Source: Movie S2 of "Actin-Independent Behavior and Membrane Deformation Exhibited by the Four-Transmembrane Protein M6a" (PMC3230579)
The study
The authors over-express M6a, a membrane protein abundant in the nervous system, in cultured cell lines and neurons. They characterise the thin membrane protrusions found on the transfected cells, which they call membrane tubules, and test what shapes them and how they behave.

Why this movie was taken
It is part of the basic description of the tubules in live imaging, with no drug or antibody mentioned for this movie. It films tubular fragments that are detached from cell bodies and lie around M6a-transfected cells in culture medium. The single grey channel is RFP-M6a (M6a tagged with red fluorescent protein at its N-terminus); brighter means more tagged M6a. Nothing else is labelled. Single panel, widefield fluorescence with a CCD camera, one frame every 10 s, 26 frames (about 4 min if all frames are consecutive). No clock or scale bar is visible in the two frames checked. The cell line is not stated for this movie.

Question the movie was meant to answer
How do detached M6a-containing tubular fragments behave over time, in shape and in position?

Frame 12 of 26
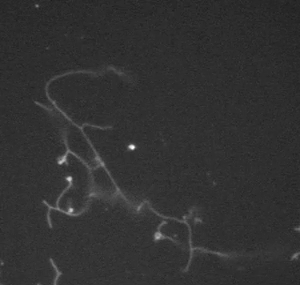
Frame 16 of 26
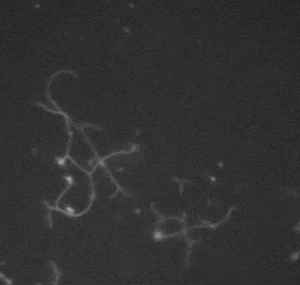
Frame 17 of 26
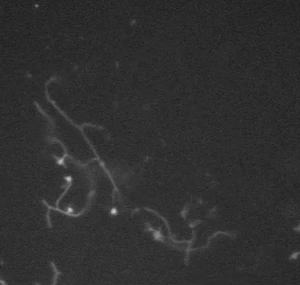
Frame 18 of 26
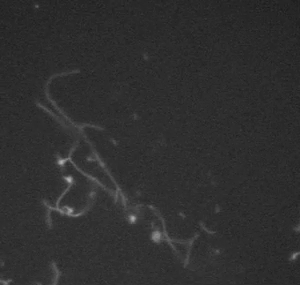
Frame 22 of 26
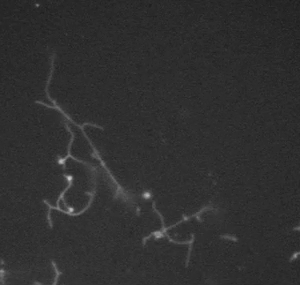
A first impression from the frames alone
Several free arms are lost within one frame interval after a long quiet period. Seen: through frame 15 the hooked arm, central link and far arm persist despite strong bending. In frame 16 the hooked arm is about half as long, the central link is gone, the far arm is shorter, the long-held compact particle has left its place, and small pieces are scattered nearby. The hooked arm is still short when straight and largely in focus in frame 22, so defocus alone is unlikely. The anchored knobs and the V-shaped fragment keep their places. Inference: several breaks happened together, through a jolt or flow pulse, a pause in the recording, light damage, or a stored stress released when one link failed. A tubule that tolerates bending yet fails abruptly would set a limit on the stability of M6a tubules.

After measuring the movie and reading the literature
Drifting membrane tubes break, probably when liquid is disturbed
In one movie, loose membrane tubes rich in the protein M6a waved intact for 15 frames and then, between two frames, lost more than half of one arm, the end of another and a connecting link, while loose particles appeared across the field, so an outside disturbance of the liquid is likely but untested.

The cause of this event could not be tested: the movie has no clock, no stage or focus record and no flow or light-dose control. The nearest test, reagent addition in three other movies, gave immediate multi-arm loss in 0 of 3. What follows concerns 1 event in 1 network.

M6a over-expression gives cells long thin membrane tubes almost without cytoskeleton. Detached pieces wave in the medium, and the paper says they keep their tubular shape for hours. In Movie S2 the hooked arm measures 99-119 px in frames 1-15, 47 px in frame 16, and 29-54 px in the 10 frames after. It is still short when straight and sharp, so it has not only left the focal plane. The far arm shortens at the same step, and the central link disappears by eye, although its box signal does not separate the two periods. A particle that had kept within about one pixel leaves. The anchored knobs stay.

Floating objects in previously empty zones rise from 0-2 per frame to 13 in frame 16, five of them far from the network. The hook later points in a new direction. Landmarks shift by 0.45-1.1 px in frames 17-19, but not measurably in frame 16. Focus softens, yet it is as soft in frames 23 and 25 without such an event. I infer a disturbed liquid or dish, at about 60%. A recording gap without disturbance (20%) and light damage (10%) remain open.

The other movies narrow this claim. Antibody addition in S4 swings all free arms at once, but their reach is not reduced in the first two exposures, so strong re-orientation alone need not break tubes. Its later bright, immobile rods differ from the thin waving stumps in S2. S3 shows no burst of debris at addition. One S3 tubule does part 50-60 s after the latrunculin label, slowly and under drug. S5 keeps its network across addition.

The paper neither mentions nor plots the S2 break (Figures 1-3). The nearest opened paper describes tunnelling nanotubes as fragile under pulling and flow; tubes coated by protein can also fail abruptly when pulled. What is left as new is a single uncontrolled break of M6a tubules without a declared drug. It is a caution about calling these tubes stable, not a measure of their strength. Time-stamped imaging with calibrated flow pulses at several light doses would decide it.

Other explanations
1. Recording gap or splice without any disturbance, the losses having accumulated unseen: about 20%. For: no clock, background and focus change at the same step. Against: landmarks stay within about 1 px; this does not exclude it. Untested.
2. Light damage: about 10%. For: repeated exposure; knob signal already falls about 6-10% by frame 15. Against: no gradual shortening, a separate particle leaves, debris appears field-wide, and the main S3 tubule survives about 82 exposures. Light dose never varied, so untested.
3. Stored stress released after one link fails: about 5%. For: link and far arm go together. Against: the hook has a free end, and distant debris is not explained.
4. Defocus only: under 3%. Frame 16 is soft, but the hook is short in 11 of 11 later frames including sharper ones.
5. Undeclared antibody: under 2%. In S4 and Fig 2E tubules become bright immobile rods; in S2 stumps stay thin and wave.

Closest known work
Nearest: PMC9551289 (opened in passages): tunnelling nanotubes in HEK cells described as fragile, breaking when elongated fast, long ones less stable under high flow shear. Same: thin membrane tubes failing under mechanical load. Differs: actin-containing, attached to cells, calibrated flow, no M6a.
PMC5576516 (opened in passages): protein-scaffolded tubes stable until elongated, then break through friction and tension. Differs: reconstituted, held at both ends; tension not measured here.
PMC3230579 (opened): same tubules, stability for hours and antibody disruption; no mechanical break.
PMC5575271 (opening only): M6a vesicles released by transfected COS-7 cells; no tubule breakage in the part seen.
PMC6131581 (opening only): M6a filopodia mutants.
Left as new: one uncontrolled break of M6a tubules in the absence of a declared drug, with stumps that stay tubular. Eight searches found no such report, which is a limited search.

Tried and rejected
Defocus as the whole cause: rejected. Gradual shortening: rejected, length flat to frame 15. Duplicate frames in S2: none. Background bump as a mark of handling: rejected, S4 has a larger bump at frames 8-9 with no event. Debris burst as a general mark of reagent addition: not supported, S4 jump is confounded by swung arms and S3 shows none. Focus loss as specific to the event: rejected, frames 23 and 25 are as soft. Link box signal as a test of link loss: not discriminating. S4 reach after exposure 20 falls to about 90 px, but this is antibody consolidation. A check gave no output; redone as a check.

